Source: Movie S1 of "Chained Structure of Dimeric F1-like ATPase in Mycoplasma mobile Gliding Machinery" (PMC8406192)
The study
The authors isolate protein complexes from the internal part of the gliding machinery of this fish-pathogenic bacterium, which includes homologues of F1-ATPase subunits, and study their structure by negative-staining electron microscopy and high-speed atomic force microscopy (HS-AFM). The cells are a gli521 (P476R) mutant that glides normally but binds its surface target more tightly.

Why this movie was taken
To view the isolated unit complex in liquid, since electron microscopy shows it stained and dried. No cells are present: the complex lies on mica in buffer (Tris-HCl, KCl, MgCl2; no ATP listed) at 24 to 27°C and is scanned by a probe. There is no fluorescent marker; colour shows height, brighter being higher. Single panel, 70 by 70 nm, 56 by 56 pixels (1.25 nm per pixel), 100 ms per frame. The printed clock runs from 0.0 to 2.0 s. No scale bar.

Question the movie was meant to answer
What surface shape does a single complex have in liquid, and does it change over the scan?

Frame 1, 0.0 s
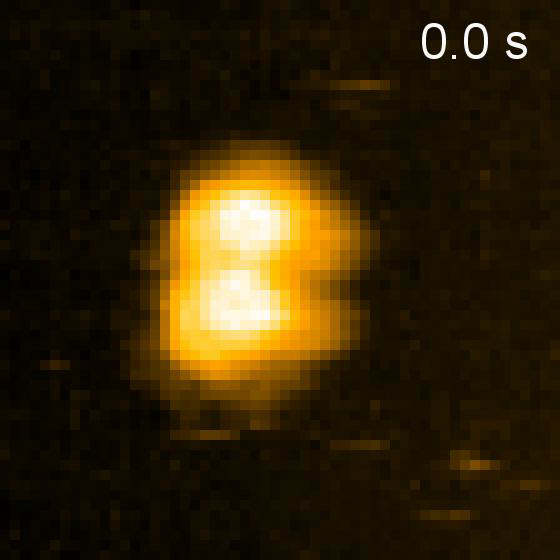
Mycoplasma mobile glides by repeatedly catching sialylated oligosaccharides on its host with surface leg proteins, pulling, and letting go. From other work, ATP powers this cycle, and chains of particles beneath the membrane, containing homologues of the F1-ATPase α and β subunits, probably supply the force, which is passed to surface proteins such as Gli521 and Gli349. Here one such unit has been taken out of the cell and laid on mica, with no track, membrane or leg to work against and no ATP listed, so the movie tests its shape and structural stability in liquid rather than a working motor cycle.

At the start the complex sits as a single compact body, roughly 25 to 30 nm across, though the probe broadens its outline. It carries two tall domains about 10 to 11 nm apart, joined by a slightly lower saddle, and each has a lower shoulder on the same side, with a notch between the shoulders. That flank slopes about half as steeply as the opposite one, and the study's other complexes are also smeared on this side of the scan, so probe lag may draw out part of the shoulders. The paired tall domains suggest two similar halves held side by side. They could be two F1-like assemblies, but single subunits are not resolved and height alone cannot identify proteins. Faint one-line streaks on the mica are probably loose molecules or scan noise. One frame cannot yet show whether the halves move.

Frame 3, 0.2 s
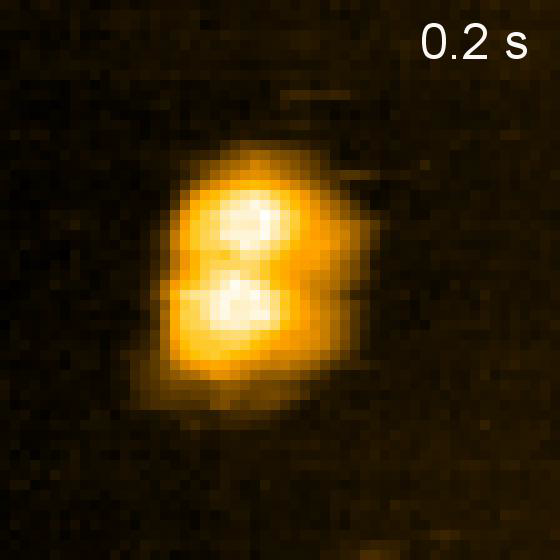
The complex holds its paired architecture in buffer: both tall domains stay in place, still about 11 nm apart with the lower saddle between them, so the two halves neither separate nor rotate visibly over 0.2 s. This suggests that a firm protein interface joins them, though adhesion to the mica could also hold them still.

The lower shoulders look less fixed. The notch between them becomes shallower over the interval, leaving only a narrow indentation at the outer edge, while the tall domains barely change. The shoulders may be flexible parts that shift with thermal motion or are nudged by the probe; poor tracking of a narrow cleft by the probe could give the same result. With no ATP listed, this is not evidence of a power stroke, and whether the cleft reopens will matter.

The mica streaks vanish and reappear elsewhere, which fits loose molecules or scan noise rather than attached parts of the complex.

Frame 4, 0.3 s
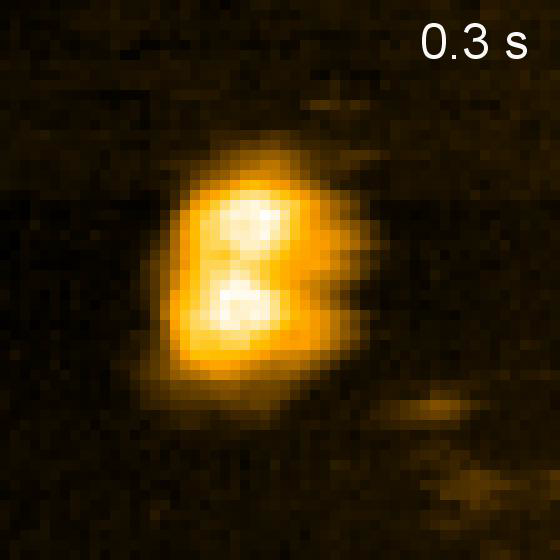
The two shoulders are separate again: the cleft that had almost filled at 0.2 s reopens within one 100 ms scan, while both tall domains and the saddle keep their places. The earlier narrowing was therefore not a lasting collapse or fusion of the shoulders. Reversible shifts fit flexible outer parts on a firmer paired core, but a change this small and brief could equally come from uneven probe tracking in a narrow gap, and with no ATP listed it does not indicate a working cycle.

Low material now shows on the mica beyond the lower shoulder, where the surface was bare. Unlike the one-line streaks, it spans several neighbouring scan lines, so it probably stayed for at least a few milliseconds, as weakly held protein or a fragment drifting over the mica might. The complex shows no matching loss and no link to it, so shedding of a subunit is not supported.

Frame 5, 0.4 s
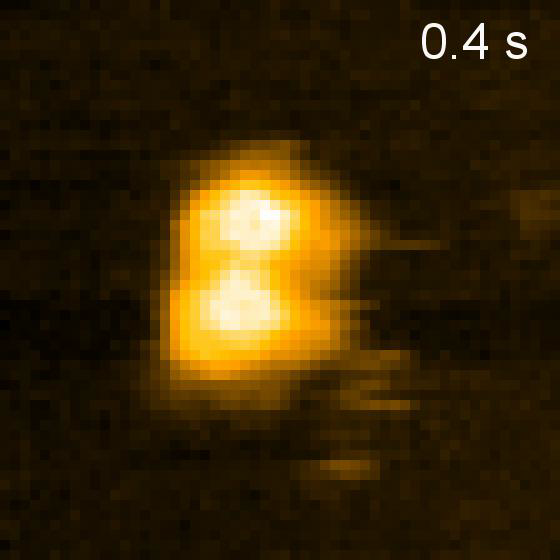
The paired core holds for another 100 ms: both tall domains and the saddle keep their places, as expected if a stable interface joins the halves, though adhesion to the mica remains an alternative. The cleft between the shoulders is still open, and the lower shoulder's outer edge moves by only about 1 nm or less on most scan lines, in either direction, so this is not a conformational step.

The clearer change is in the low material on the mica. The two patches seen at 0.3 s are gone, and broken streaks now lie roughly 10 nm or more closer in, some reaching the edge of the lower shoulder. Most last only one or two scan lines, a few milliseconds, so this material is moving faster than the probe can trace it. A separate faint patch, about five scan lines deep, also shows on the mica well beyond the upper shoulder, too far away to be part of the complex. The streaks are therefore probably loose protein too, diffusing or being pushed by the probe. A floppy segment tethered to the lower shoulder is also possible, but no continuous link is resolved, and one contact cannot distinguish binding from chance passage.

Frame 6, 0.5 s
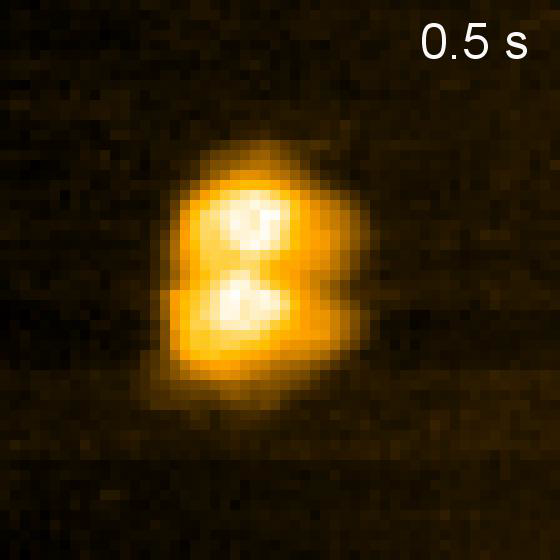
The complex is left alone on the mica with its paired shape intact. The loose material that reached the lower shoulder at 0.4 s is gone from the surrounding surface, and neither tall domain nor shoulder has lost visible mass. A brief encounter by freely moving protein, perhaps swept away by the probe, now looks more likely than stable binding. The tethered-segment idea is weakened but not excluded, since a thin chain could lie against the body or move too fast to trace.

The lower shoulder's edge again shifts by no more than about 1 nm, and the cleft stays open, so contact with the loose material left no visible mark on the outer part. Shifts this small fit thermal motion or ordinary scan flicker. The tall domains keep their spacing; slight changes in the lower one's summit are within scan flicker. A low ledge beside that domain persists across both scans, unlike the streaks, so it may be part of the complex, though probe broadening could contribute.

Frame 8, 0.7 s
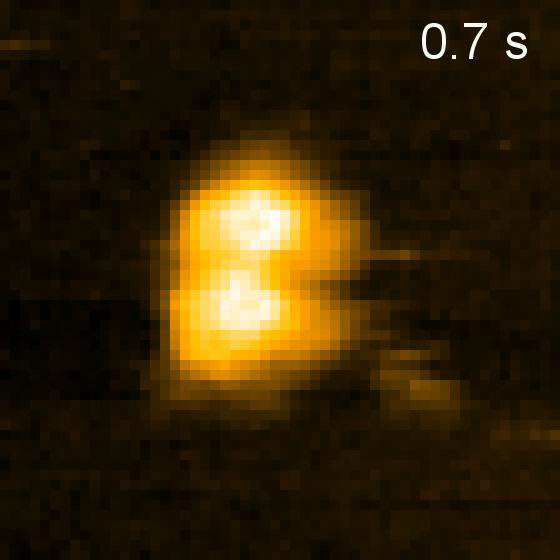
The paired core stays intact for another 0.2 s, while the cleft partly fills at 0.6 s and by 0.7 s stands at its widest so far, cut well in toward the saddle. The outer parts thus show another brief narrowing and recovery, from thermal motion or uneven probe tracking, and both tall domains and the saddle take no part in it.

Low material also returns beside the lower shoulder. A short spur shows at that shoulder's edge at 0.6 s. By 0.7 s a low patch about 10 nm long lies just beyond it, spanning seven or so scan lines, so something stayed there for roughly 10 ms or more. Its slant away from the complex could be its real shape or outward drift during the scan.

Material has now appeared on this side at 0.3, 0.4 and 0.7 s, so a floppy segment that is only sometimes traced is plausible again. Loose protein repeatedly meeting the shoulder, or being pushed there by the probe, fits as well, because only faint, broken signal bridges the gap. The complex shows no matching loss, so shedding remains unsupported. The single-line streak at the upper shoulder is too brief to identify.

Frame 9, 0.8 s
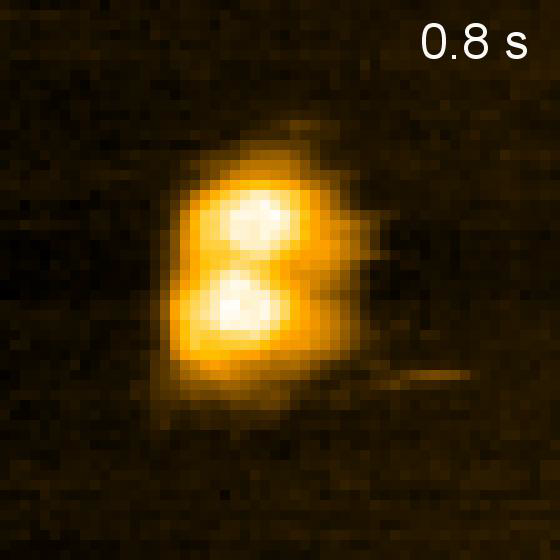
The cleft closes back from its wide opening at 0.7 s to a middling depth, less filled than at 0.2 s, while both tall domains and the saddle keep their places. The outer parts thus vary around a firmer paired core, probably by thermal motion. The upper shoulder's edge also becomes ragged and reaches about 1 nm farther out on some scan lines, which is within earlier flicker. Uneven probe tracking could explain both changes, and nothing here points to a power stroke.

Beyond the lower shoulder, the low patch is reduced to one clear scan line with a fainter one beside it, so the material was held there for only about 2 to 4 ms this time. It lies within almost the same area as the 0.7 s patch, which modestly favours a floppy tethered segment or a weak sticking site on the mica over random passage. A second low bump, about 6 nm wide and two or three scan lines deep, now stands at the outer fringe of the upper tall domain, where there was almost nothing at 0.7 s. Low material can therefore show at the other end of the complex too, as a loose molecule touching it or a flexible edge part briefly extended would.

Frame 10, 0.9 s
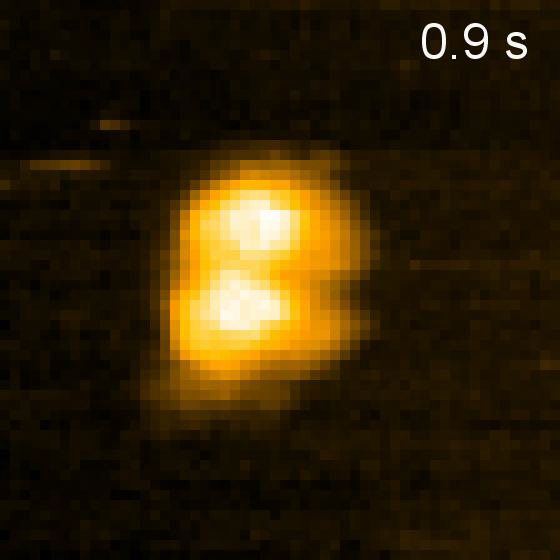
The outer parts change little in this scan. The cleft stays at much the same depth, opening slightly only at its outer end; the lower shoulder's tip sharpens but moves by less than 1 nm, and the ragged edge of the upper shoulder smooths over. Both tall domains and the saddle keep their places. Such small shifts fit thermal motion of the outer parts or uneven probe tracking, and with no ATP listed they indicate no working cycle.

The low patch beyond the lower shoulder is gone, and so is the bump outside the upper domain, again without visible loss from the complex. Two short, single-line streaks appear on the opposite side, beyond the upper tall domain, with bare mica between. Some of this material is thus probably loose protein or scan noise, although a tether at the lower shoulder is not excluded. The low ledge beside the lower domain persists, which still favours it being part of the complex.

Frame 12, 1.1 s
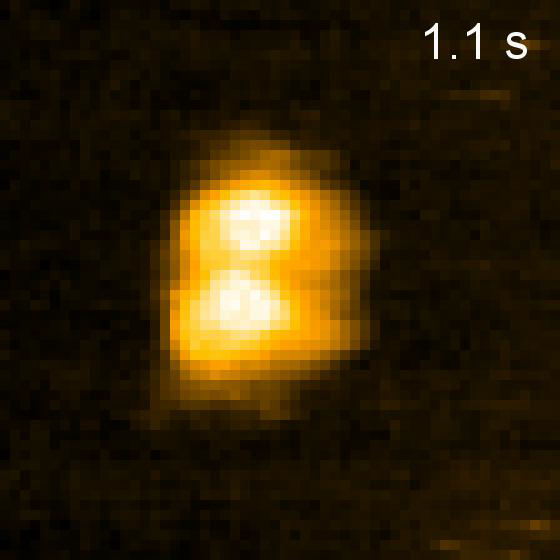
The cleft between the shoulders fills partway at 1.0 s and a little more evenly by 1.1 s, when the lower shoulder's tip is also blunter and the two outer edges nearly join. The narrowing lasts two scans, as it did at 0.1 to 0.2 s. The shoulders may settle against each other for 100 ms or more, or a flexible segment may lie across the gap, though poor probe tracking remains possible. Both tall domains and the saddle hold their places, so the paired core does not take part.

Low material about 6 nm across stands just beyond the upper shoulder at 1.0 s, over roughly five scan lines or 9 ms, and is gone by 1.1 s. The low fringe outside the upper tall domain then reaches about 2 nm farther out. That material may have docked there, but no path is resolved, and a shifting flexible edge would look the same. Such material near both shoulders makes loose protein more likely than a single tether at the lower one.

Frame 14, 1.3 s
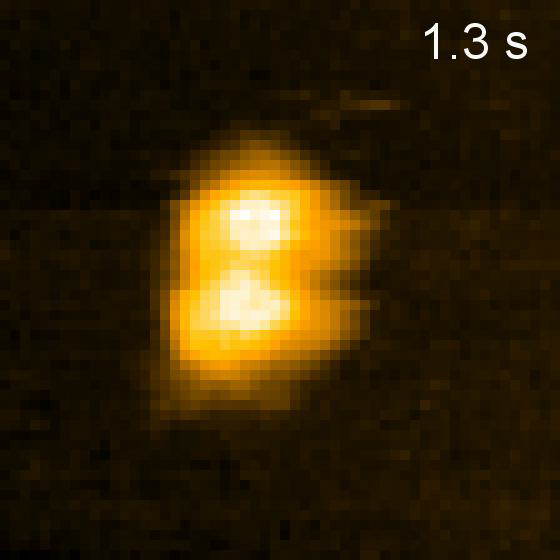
The shoulders stay closed up for a third scan, then part again. At 1.2 s the cleft is about as full as at 0.2 s, leaving little more than a step at the outer edge, and by 1.3 s it is clearly open. A filled state seen in three scans running and then fully reversed could mean flexible outer parts that rest against each other for a time, or a mobile segment that lies across the gap and leaves. It is weak evidence, because the cleft has varied from scan to scan without a pattern and three filled scans in a row could fall together by chance. Both tall domains and the saddle keep their places.

As the cleft opens, both shoulders grow ragged, with tips 1 to 3 nm farther out on only one or two scan lines, suggesting millisecond motion or scan noise. The wider side of the upper domain's fringe has retreated since 1.1 s, so any docking there was brief. Thin streaks near that domain are probably loose protein or noise.

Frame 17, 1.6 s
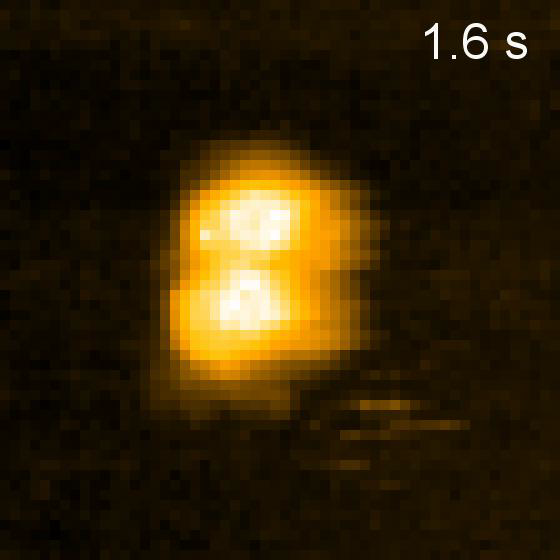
The outer parts of the complex stay open for two scans and then fill once more while the paired core holds, with both tall domains still about 11 nm apart. The cleft is open at 1.4 and 1.5 s, with both shoulders drawn out to ragged tips on single scan lines, and by 1.6 s only a shallow step remains at the outer edge. The displacement is 1 to 2 nm and involves one scan, so thermal motion and uneven probe tracking remain equally possible.

A faint low patch, about three scan lines deep, appears just beyond the upper shoulder at 1.5 s, close to where material stood at 1.0 s, and is gone by 1.6 s. Broken streaks then return beyond the lower shoulder, across about nine scan lines (roughly 16 ms). Separated by bare mica, they suggest something moving in and out of the probe's path. Repeat visits near both shoulders fit loose protein or weak mica-binding sites better than one tether, though a floppy segment at the lower shoulder stays possible.

The upper domain's summit looks broader at 1.6 s, with one raised spot away from the shoulders; a single scan cannot establish a subunit rearrangement.

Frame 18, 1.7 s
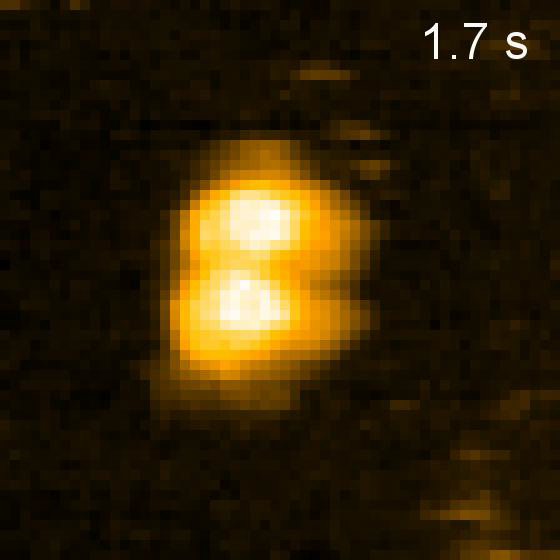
The shoulders part again within one scan, so the filling at 1.6 s was another reversible change in the outer parts. The cleft is now open well in toward the saddle, and the lower shoulder narrows to a tip that reaches less than 1 nm farther out. Thermal motion remains a likely cause, with uneven probe tracking still possible. The paired core holds, and the raised spot on the upper domain's summit is gone, so the broadening was flicker rather than a subunit rearrangement.

The streaks just beyond the lower shoulder have nearly vanished, while low material now lies roughly 25 nm from it, over about seven scan lines (some 12 ms). No link crosses the bare mica between, and a tether would have to span about the width of the complex, so loose protein now looks more likely. Three short streaks also appear beyond the upper shoulder; these could be other molecules, the same one moving during the scan, or noise.

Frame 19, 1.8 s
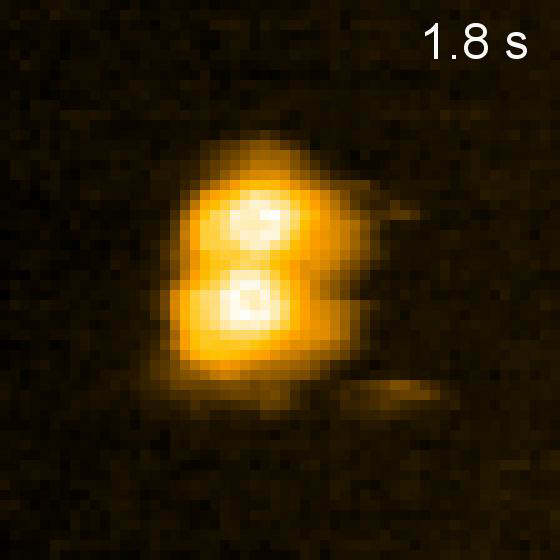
The low material is back beside the lower shoulder, while the patch about 25 nm away has gone. It now lies within a few nanometres of the shoulder, about 13 nm long but only some four scan lines deep, so it stayed for roughly 7 ms. One molecule may have moved inward between scans, or two different ones were caught. Repeated visits here keep a weak mica-binding site or a floppy tether possible, but with no clear link resolved, loose protein fits equally well.

The paired core holds. The inner end of the cleft fills slightly and the lower shoulder's tip draws back by about 1 nm or less, both within earlier flicker. The lower domain's summit shows a small dip flanked by higher points. A shallow dip 2 to 3 nm wide sits in much the same place in most of the earlier scans, so it may be a real feature of the summit. F1-type rings have a central cavity, which makes this suggestive, but the dip spans only a pixel or two and a similar one on the upper domain could also be an imprint of the probe's shape, so it cannot identify a ring.

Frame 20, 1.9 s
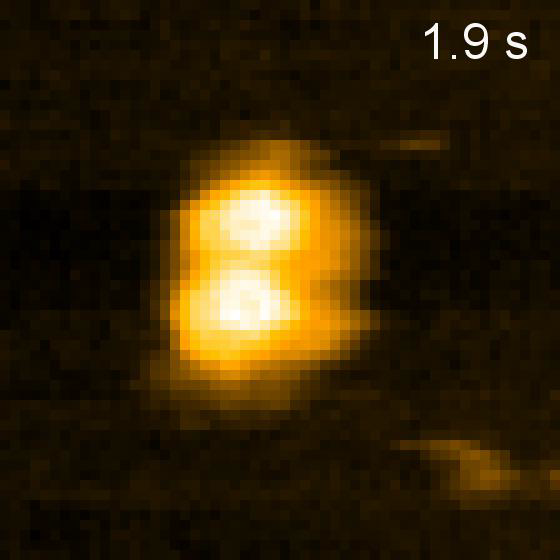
The loose material has left the lower shoulder's edge again, while the complex stays whole. A low patch now lies farther out on the same side, its near end roughly 11 nm from the shoulder and its centre about 14 nm from where the 1.8 s patch lay. It spans about seven scan lines (some 12 ms) and slants away from the complex, so it may be an elongated molecule or one drifting outward during the scan. If this is the same molecule, it moved in and out within two scans, as weakly held, diffusing protein would; a different molecule is equally possible. With bare mica between and no loss from the complex, neither a tether nor shedding gains support.

Both tall domains, the saddle and the open cleft hold their places. The lower shoulder's tip reaches about 1 to 2 nm farther out on two scan lines, and the cleft's floor on some lines by about 1 nm, so much of the flank shifts together rather than the gap closing. The shallow dip on the lower domain's summit is still there, though faint. Its persistence fits a fixed feature of the domain, without showing that it is a ring cavity.

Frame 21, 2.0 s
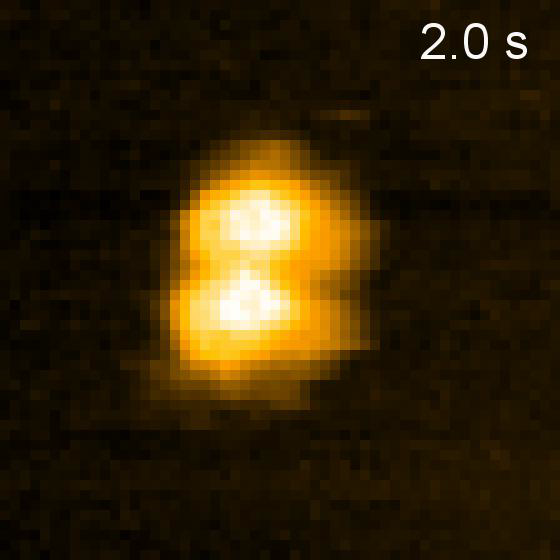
The complex ends the movie as it began, a paired body with two tall domains still about 11 nm apart, so its core shows no lasting change over 2 s in buffer. That fits a firm interface between two similar halves, probably helped by adhesion to the mica. With no ATP listed, it does not show whether the halves move during a working cycle.

The outer parts change only slightly in the last scan. The cleft keeps much the same depth, while the lower shoulder becomes blunter and its farthest point shifts about 2.5 nm away from the cleft. The shoulder's edge changes shape rather than closing the gap, as a flexible part might, though uneven probe tracking remains possible.

The low patch farther out is gone and the mica there is bare, with no visible loss or gain by the complex. Loose, weakly held protein remains the simplest reading of these visits, and a tether is still unproven. The low ledge beside the lower domain persists, so it is probably part of the complex.

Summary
Mycoplasma mobile probably drives its surface legs with ATP-using units beneath the membrane that contain F1-ATPase subunit homologues. Here one isolated unit lies on mica with no ATP listed, so the movie tests its shape and stability rather than a working cycle; even with ATP, the reported turnover is only about 0.18 per second per β subunit (PMC11864180), slow beside 2 s. From 0.0 to 2.0 s the complex keeps a paired core: two tall domains about 10 to 11 nm apart, joined by a saddle. A firm interface probably holds the halves, though adhesion to mica may help.

Two lower shoulders share one side, and the cleft between them varies. It is fullest at 0.1–0.2, 0.6, 1.0–1.2 and 1.6 s, widest at 0.7 s, and reopens each time. The edge there wanders by about 0.5 nm, no more than the rest of that flank, so thermal motion of outer parts cannot be told from uneven probe tracking. Low material comes and goes near both shoulders (0.3, 0.4, 0.7, 1.0, 1.5, 1.8 s) without visible loss from the complex, so it is most simply loose protein.

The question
The movie answers partly. In liquid, the complex has a two-lobed surface about 26 nm wide and 30–35 nm long including its low fringe, with a saddle, two shoulders and a cleft; 0.0, 0.5, 0.7 and 1.7 s show this best. Probe broadening inflates the outline and subunits are not resolved, so the movie alone does not prove a dimer. Later cryo-EM did find two F1-like ATPases in a block of about 35 by 25 by 15 nm (PMC11864180), which fits. The core does not visibly change between 0.0 and 2.0 s. The outer parts seem to change (compare 0.7 or 1.7 s with 0.2 or 1.2 s), but whether that is real motion stays open. So does generality, from one complex over 2 s.

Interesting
First, both shoulders lie on one flank, but two other complexes in the study, lying in other orientations, are also broader and more ragged on that same side of the scan. Probe lag on a trailing edge may therefore create part of the shoulders, and their layout is poor evidence for symmetry; cryo-EM reports a pseudo-twofold dimer. Scanning the same particle in both directions, or turned by 90 degrees, would decide.

Second, each tall domain carries a shallow dip 2 to 3 nm wide, which persists in the average of all scans. It could be the mouth of an F1-like ring, or the same probe shape printed on both summits. Confidence is low; a sharper probe, smaller scan field and simulated images from the cryo-EM model would test it.

Third, stability may be a matter of time and orientation. Another complex in the study loses one tall domain abruptly at about 1.4 s and the other by 6.9 s, leaving a lower base, so the tall domains can detach under scanning; longer scans at different forces would give their lifetime. The persistent low ledge beside the lower domain here resembles the fluctuating low protrusions marked around another complex, so it is probably part of the unit and may be a flexible linker to the next. Confidence is moderate for the first and low for the second; HS-AFM of short chains with tagged subunits would test it.

